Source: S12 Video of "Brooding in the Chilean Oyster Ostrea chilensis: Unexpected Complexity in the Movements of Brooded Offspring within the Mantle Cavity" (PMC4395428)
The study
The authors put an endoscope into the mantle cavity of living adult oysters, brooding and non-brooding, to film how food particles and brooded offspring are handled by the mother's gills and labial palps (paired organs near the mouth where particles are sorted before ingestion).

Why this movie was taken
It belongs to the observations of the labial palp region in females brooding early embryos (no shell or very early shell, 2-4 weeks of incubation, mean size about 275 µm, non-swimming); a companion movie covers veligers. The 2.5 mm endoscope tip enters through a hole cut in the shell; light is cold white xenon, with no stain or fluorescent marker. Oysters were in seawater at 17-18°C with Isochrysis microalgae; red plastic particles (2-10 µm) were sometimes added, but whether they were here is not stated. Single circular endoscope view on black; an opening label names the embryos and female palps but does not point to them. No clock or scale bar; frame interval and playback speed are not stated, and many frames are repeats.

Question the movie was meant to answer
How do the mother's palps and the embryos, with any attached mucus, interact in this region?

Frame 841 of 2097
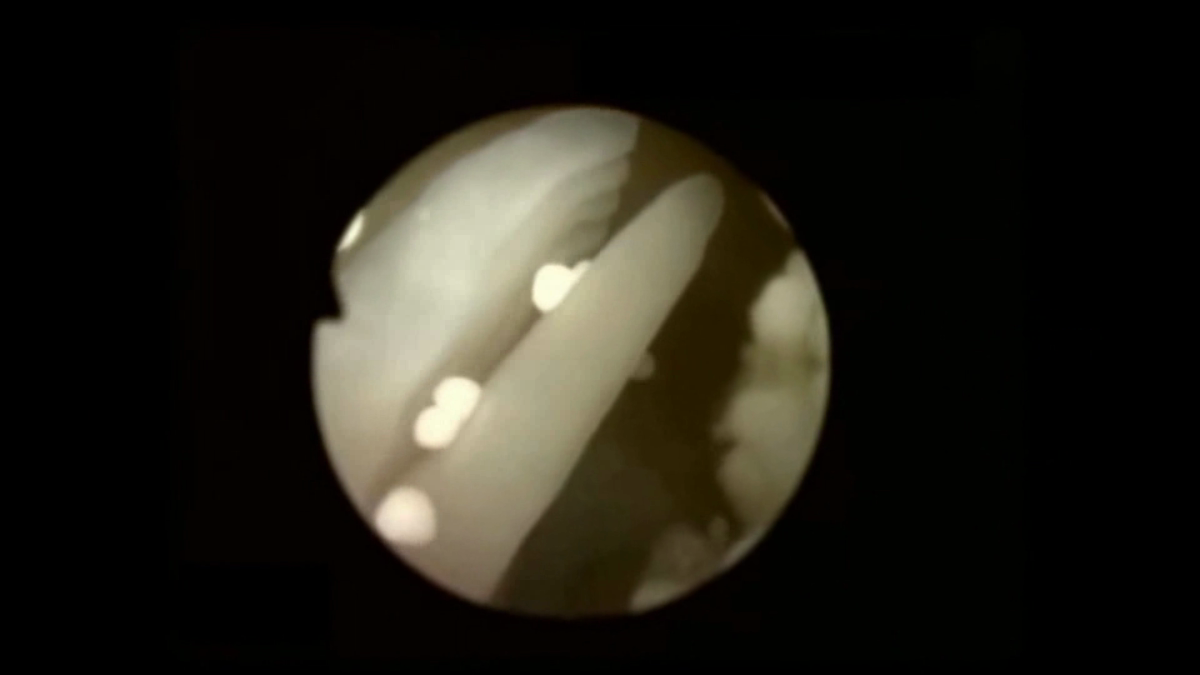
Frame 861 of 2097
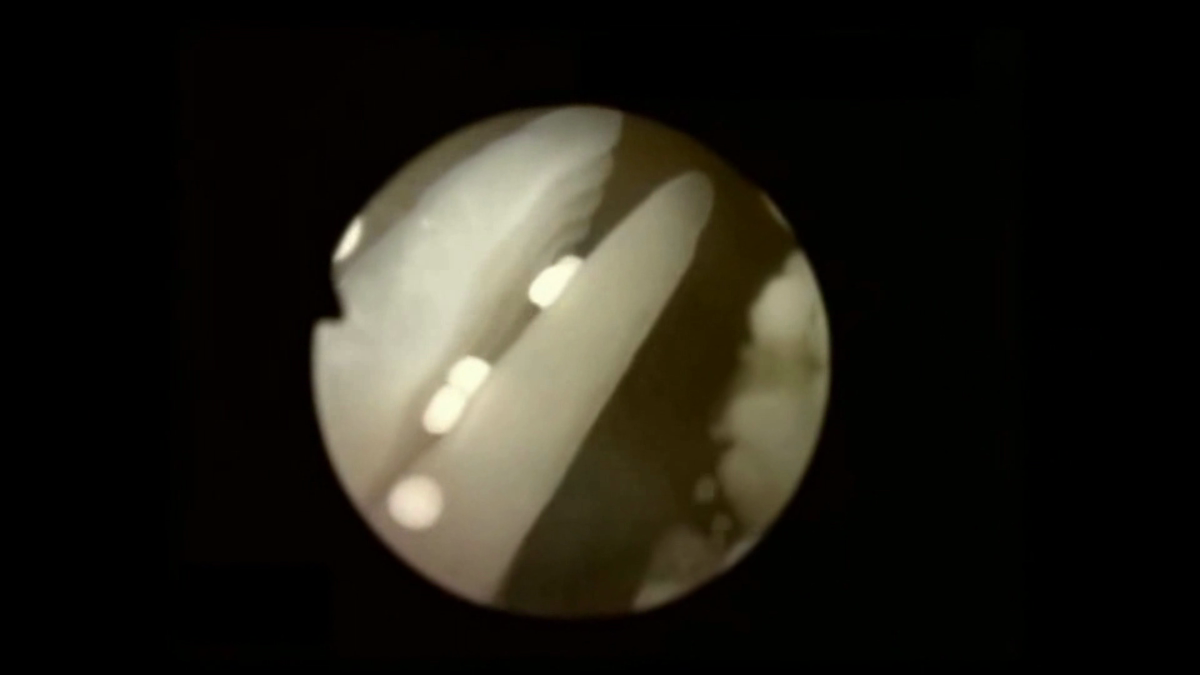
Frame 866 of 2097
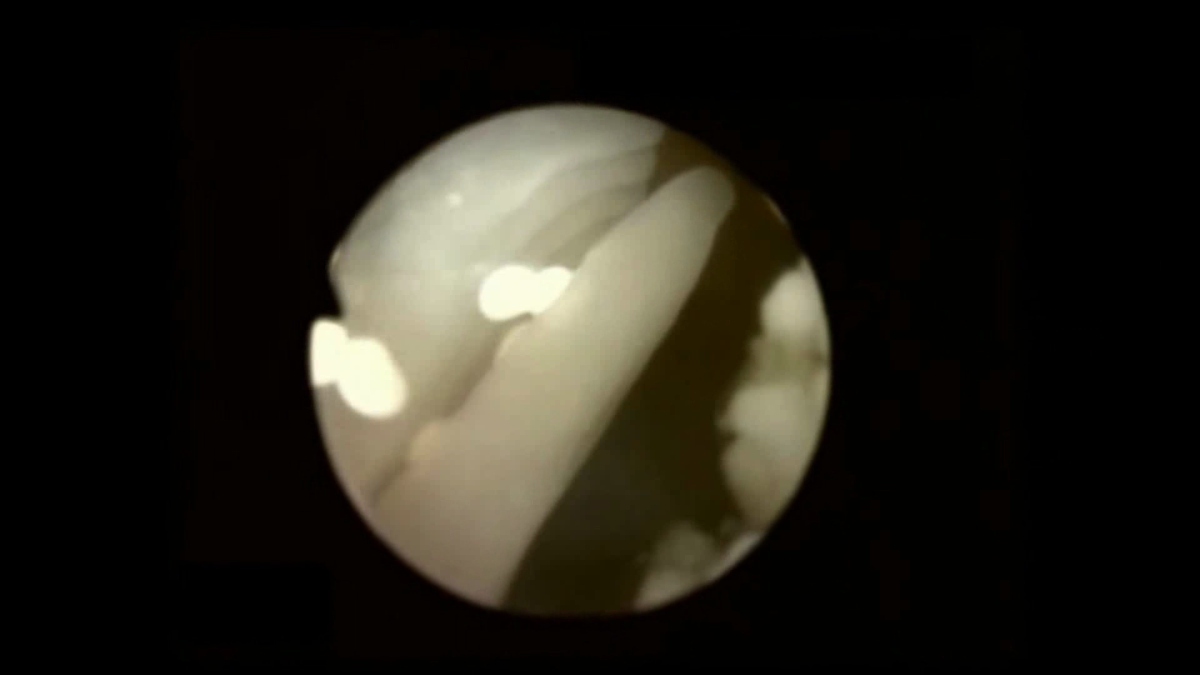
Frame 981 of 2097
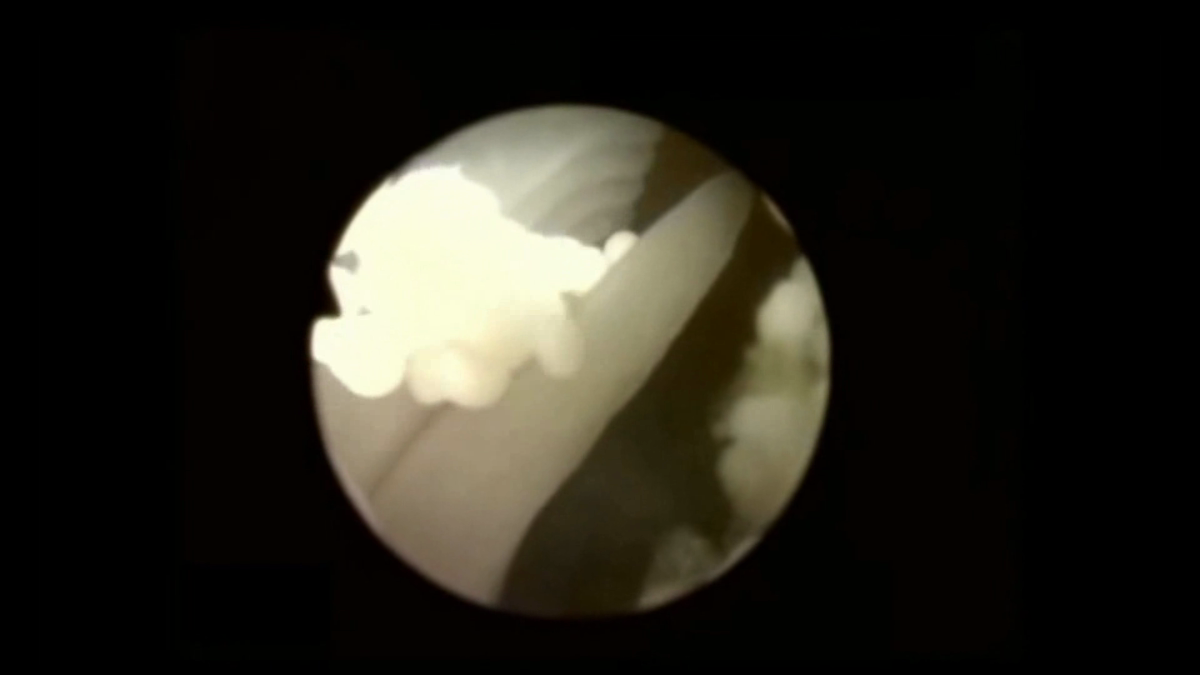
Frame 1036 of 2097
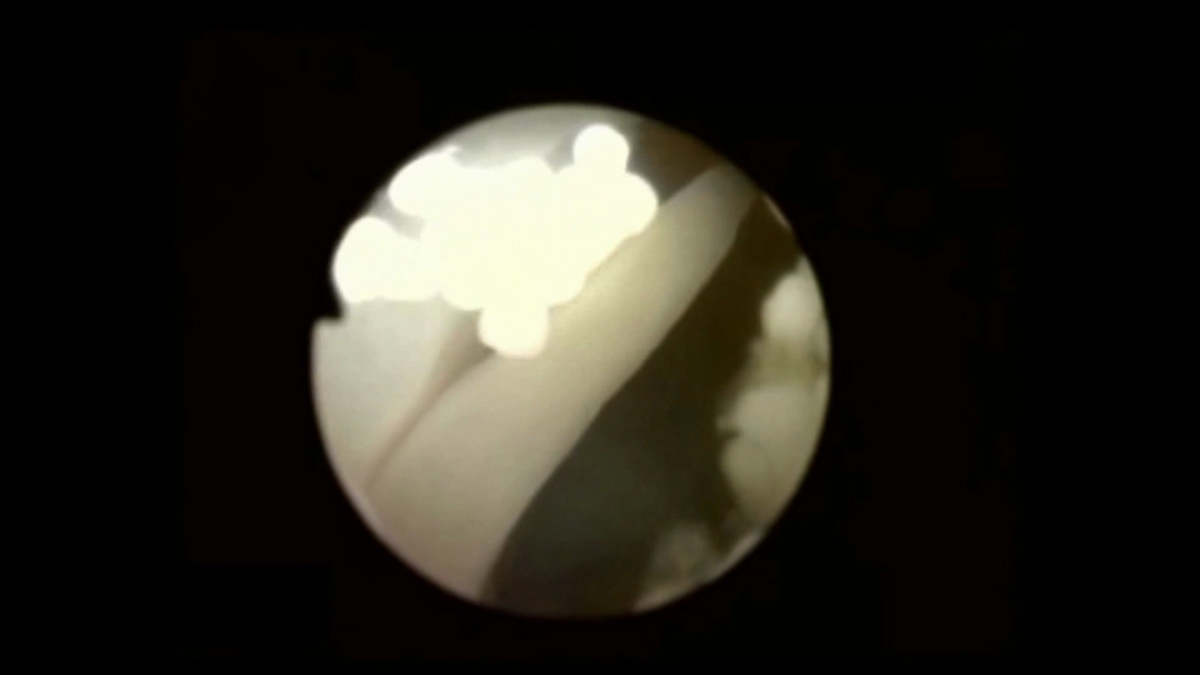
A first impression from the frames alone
The bodies leaving behind the palp look much smaller and dimmer than the embryos entering the cleft. Seen: the emerging bodies (for example 739, 1211, 1270) look roughly half as wide as embryos in the cleft, or less, and far dimmer. Larger, brighter bodies that crossed in front of the palp share the same region (1329, 1388). Inference: the small bodies may be the same embryos farther from the lens, since a wide-angle endoscope exaggerates depth. They could instead be a different class, such as smaller or failed embryos, fragments or mucus-bound pseudofaeces, which would mean the palps sort by size. The label 'releasing clean embryos' depends on the first reading.

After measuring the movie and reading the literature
Small bodies behind the palp are probably distant embryos
In one movie, the small dim spots that drift out from behind the oyster's palp look small mainly because they are farther from the endoscope: 29 of 33 bodies that could be followed got smaller, and 31 of 33 got dimmer, as they drifted away, along nearly the same curve that relates size to brightness among all the bodies.

A brooding oyster appears to take in large bright embryos at the cleft between its palps and to let out small dim bodies behind them. If that difference were real, the palps would be sorting their own brood. In this movie the measurements say it is mostly distance, though the decisive test, stereo or collecting the bodies, cannot be run here.

The appearance is there. Embryos near the mouth of the cleft span about 51 x 37 pixels, bodies that crossed in front of the palp 43-53, and emerging bodies mostly 20-32. Embryos in the cleft also look smaller toward the palp tip, partly because the palps hide them.

Two cues point to depth. The first is occlusion: in three sequences examined, small bodies enter view as crescents cut off by the palp's edge, so they lie behind it, whereas large ones are whole against its face. The second is the test the first reader proposed. With a lamp beside the lens, equal bodies should dim roughly as the square of apparent diameter. The 111 clean detections, from 53 bodies, follow one trend with exponent 1.7-1.9 (r = 0.90); of 33 bodies followed, 29 shrank and 31 dimmed. Size scatter about the trend is 9%, close to the 10% spread the authors measured under a microscope. A hidden class at 0.7 of normal size or below would have been found; one at 0.8 would not.

Several results pull the other way. Four tracks did not shrink. Only one of 121 detections lies between 36 and 44 pixels, so the large end rests on about six detections, and no body was followed across the range. Passing behind the lamella trims some tracks. Bodies very close to the lens are larger yet dimmer. In another movie, with no palp, embryos get smaller along the groove, from about 24 to about 10 pixels by position, but one that shrank from 24 to 19 grew brighter, and whole-field fits gave no relation. So distance shrinks embryos without palps, but brightness measures distance only in favourable places such as the dark water beside the palp.

What remains untested: that the emerging bodies are the embryos that entered, or are clean. Ragged mucus clumps would be dropped by my filter. The source paper says embryos fall behind the palps after cleaning, which fits where these bodies appear, and gives no size comparison in the passages read. I found no report of size sorting of embryos by palps. The apparent sorting is probably a perspective artefact, and ordinary.

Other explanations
A smaller class (failed embryos, fragments), about 0.06: predicts bodies off the trend. Not seen down to 0.7x, but it survives if only about 0.8x smaller, rare, or also darker by just the amount distance would give.
Mucus-bound pseudofaeces, about 0.03: predicts ragged or coloured bodies. Bodies looked round and pale, but my roundness filter would drop ragged ones, and colour was not measured.
Blur or compression as main cause, about 0.02: could act near 16-20 px; does not explain 44-52 px bodies shrinking or the palp occluding the small ones.
Exposure change, about 0.01: one step near 865; small bodies on both sides of it.

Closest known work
Nearest opened: PMC4395428, the source paper. Same: embryos released behind the palps. Left over: only the check that their small, dim look in S12 is mostly distance, a correction of a reading rather than new biology.
PMC13599334 (one passage opened): monocular endoscopic depth estimation; that passage gave no falloff law.
PMC7571214 (search abstract only): depth from shading in capsule endoscopy.
PMC5825078 (search abstract only): endoscopy and pre-ingestive selection of food in bivalves, not embryos.
No report of palps sorting embryos by size was found in checks (open-access titles and abstracts only).

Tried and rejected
Whole-field detection mixed saturated cleft bodies with flicker and was dropped. Static smudges on the far lamella were removed as they pulled the faint end. The first residual mixture test preferred two components slightly (delta BIC 6); both have the same mean (-0.007, 0.008) and different widths, a heavy tail, and the preference vanishes after excluding the two faintest detections (B <= 15). Largest outlier: frame 685, residual 0.39, B 7. Others reach 0.23. Whole-field fits in S11 and S2 gave r 0.21 and -0.25: embryos there touch, saturate or sit on bright gills, so this is not a clean test, but it gives no support. In S2 contrast is not monotonic with size. One run returned nothing. Not tested: colour, red particles, embryo identity through the cleft, stereo depth.

